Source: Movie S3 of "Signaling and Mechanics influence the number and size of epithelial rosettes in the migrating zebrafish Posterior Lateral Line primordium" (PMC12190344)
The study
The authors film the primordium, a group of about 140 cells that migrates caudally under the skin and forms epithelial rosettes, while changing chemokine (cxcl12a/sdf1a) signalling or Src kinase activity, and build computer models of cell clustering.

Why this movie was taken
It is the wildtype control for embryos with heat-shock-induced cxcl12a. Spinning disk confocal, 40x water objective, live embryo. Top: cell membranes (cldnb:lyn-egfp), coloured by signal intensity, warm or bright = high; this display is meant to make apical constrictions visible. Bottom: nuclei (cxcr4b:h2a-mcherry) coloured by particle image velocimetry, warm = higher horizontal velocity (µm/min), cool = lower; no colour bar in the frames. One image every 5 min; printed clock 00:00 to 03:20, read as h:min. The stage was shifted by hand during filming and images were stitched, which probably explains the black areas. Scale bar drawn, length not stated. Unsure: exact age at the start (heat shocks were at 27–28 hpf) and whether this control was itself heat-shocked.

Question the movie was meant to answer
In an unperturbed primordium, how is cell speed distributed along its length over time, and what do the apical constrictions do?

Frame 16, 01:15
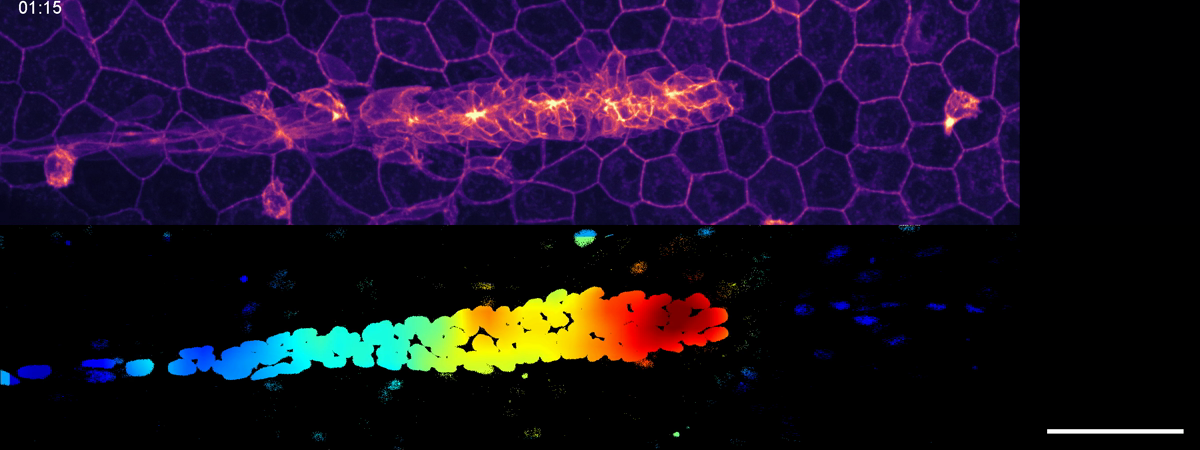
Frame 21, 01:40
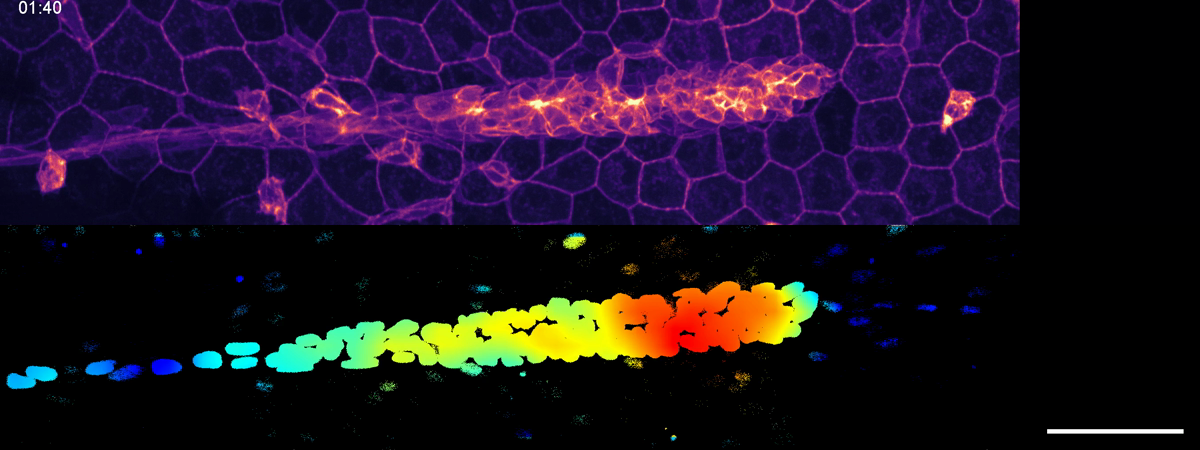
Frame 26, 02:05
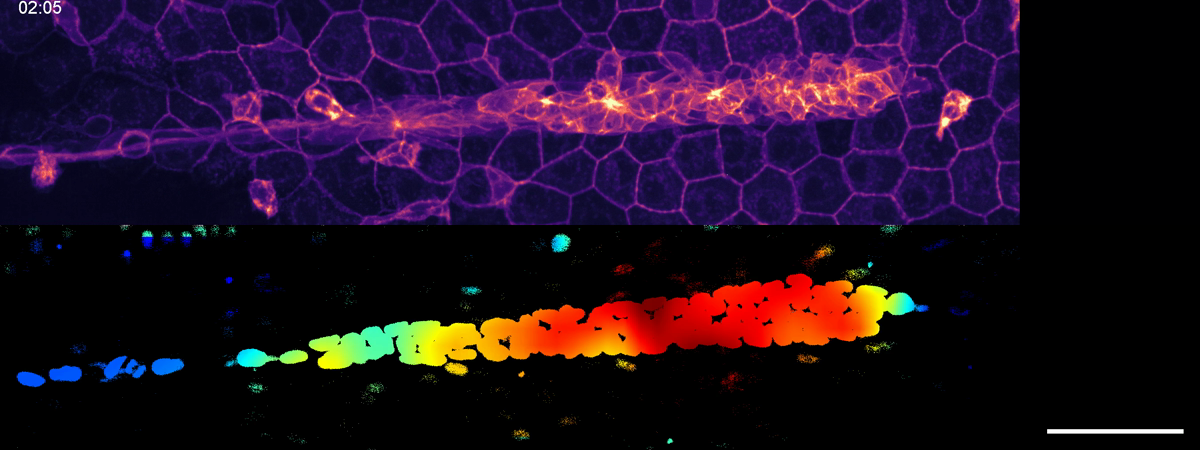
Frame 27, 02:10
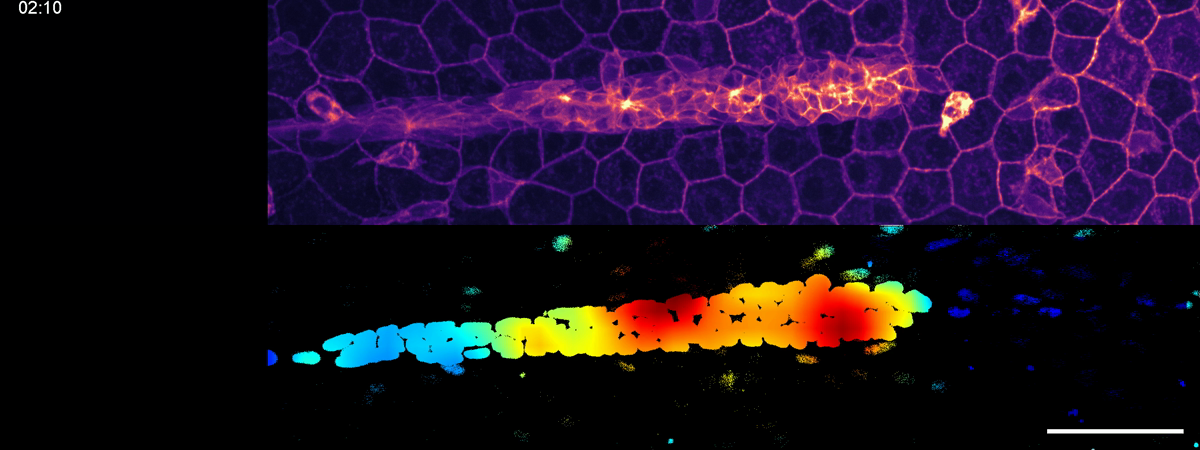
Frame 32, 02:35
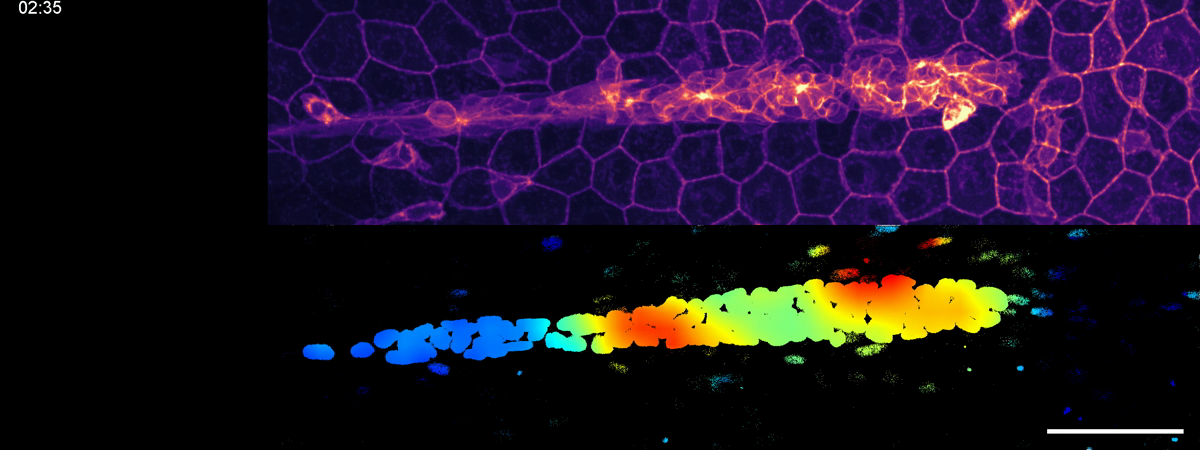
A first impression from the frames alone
A fast zone recurs at one place on the flank while cells move through it. Seen: from 01:15 to about 02:35 a local velocity peak recurs at nearly the same embryo position, first in the front, later around more posterior rosettes. It stays there across the stage shift at 02:10, which argues against an artefact fixed to the camera field if the stitching is correct. Inference: the path itself may vary locally in ligand, matrix or confinement, so that speed depends partly on place and not only on position within the primordium. A fixed velocity-grid effect or nearby stationary nuclei that also read fast could mimic it.

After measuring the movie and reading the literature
Migrating cells speed up at one flank spot
In one fish embryo, as a cell cluster crawled along the flank, all 21 cells that could be followed across one nearly fixed spot sped up there by about a quarter and then slowed again, and cells at the front and the rear of the group did so in turn; why is untested.

First, what is missing: no test of cause was possible. Ligand, matrix and somite borders are unlabelled, there is no z data, and the strong evidence is from one embryo. What follows is a movement that is seen, and a cause that is inferred.

The lateral line primordium is usually described as gliding at a steady pace, with speed differences attributed to a cell's rank in the group. The first reader saw a fast zone that stays in place while the group moves through it. In this embryo it is real.

Decoding the velocity colours gives a near-vertical fast band at x about 620-730 from 01:15 to 02:35. Measuring displacement afresh from the uncoloured nuclei in Movie S1, with another window and grid, gives the band again. Of the nuclei tracked on both sides of the site, 21 of 21 were faster in it, 14.5 to 18.6 and back to 14.7 px per frame; neighbouring places gave troughs or nothing significant. Cells near the tip, and later cells 260-370 px behind it, respond alike. Membranes agree more modestly, and place explains more than shuffles do.

Simple artefacts do not fit. The camera field jumped about 267 px; the site moved 29 px. Skin there drifts smoothly.

Several results count against a strictly fixed patch. The peak steps back about 10 um near the stage move and drifts faster than the skin. The band fades after frame 35. Two of three traced rosettes show no gain. Rosette spacing widens as one pair straddles the site and narrows after, but widens again elsewhere. A stretch wave running backward through coupled cells at nearly the migration speed could explain these; a tilted flank is a lesser rival.

Of three other embryos opened, one, a control morphant (S5), shows comparable fast regions, one lasting across a stage shift, but as steps that later move or vanish. S6 is too gapped and S7 was only looked at. A somite period is speculation: lesser peaks are spaced 66-74 um, yet are not significant in tracked nuclei.

The preprint uses these maps to compare leading with trailing cells, and Fig. 1 crops the primordium. The published version mentions periodic slowing and speeding in controls; new here is the tie to a place. Skin-removal and laminin/integrin studies show that surroundings matter, without mapping speed by place in passages read. I found no report of it in a limited search.

Next: three-dimensional nuclear tracking in many embryos with somite borders, Cxcl12a and laminin labelled.

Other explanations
1. PIV grid, window or colour artefact: under 3%; the band survives another method, window and grid, and nucleus tracking. The authors' own PIVLab run was not repeated with a shifted grid.
2. Camera-fixed distortion or stitching: under 5%; the field moved about 267 px, the site 29 px. The step near the stage move may be a small registration residue.
3. Local movement of the embryo: about 5%; skin displacement is smooth, about -0.4 px/frame there, not +4. Deeper tissue under the primordium was not measured.
4. Projection of a tilted or curved flank: about 10%; 18.6 falling to about 14.6 px would need about 38 degrees of tilt on both sides (inference); no z data to test it.
5. A stretch wave passing back through coupled cells at nearly the migration speed, so that it looks almost static: about 27%. The extra backward drift of the peak and its fading fit this better than a fixed patch; the near-static position over about 100 min fits a patch better. Not separable in one embryo.
6. Stationary nuclei reading fast: rejected; primordium nuclei were tracked individually.

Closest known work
Nearest: PMC13405218 (the published version in Development; passages opened). Same kind of data; reports rosette splitting or fusion in controls 'in association with periodic slowing and speeding of the primordium'. What is left as new: a speed-up tied to a nearly fixed place, shared in turn by cells of different rank. Its supplementary figures (S1C,D) were not seen.
PMC7688310 (passages opened): removing skin stops cells, healing restores about 0.8 um/min; surroundings can set speed, but after wounding.
PMC13286361 (passages opened): laminin/integrin mutants, instantaneous speed over time, Lamc1 at somite borders and Lama5 absent there; no speed against place in passages read.
PMC1847803 (passages opened): constant 1.7 somites/h, on a coarser scale.
PMC11459259 (opening of abstract only): 'constant velocity'.
Yamaguchi et al. 2022 was not found in the search and not read.

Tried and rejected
Camera-fixed and PIV-grid artefacts and local skin drift did not account for the band. Results against or not for the reading: rosette traces, C 16.2 px in 640-710 vs 14.7 in 520-600, but A 13.1 vs 14.7 and B 14.2 vs 14.4, and the tracer merged C and D; peak drift beyond skin drift; rosette spacing widening again later, density correlation weak, S5 steps moving or vanishing; no significant peak at 470 or 850. Somite borders could not be located. Failed scripts: checks. The first S6 run locked onto the scale bar and was redone.

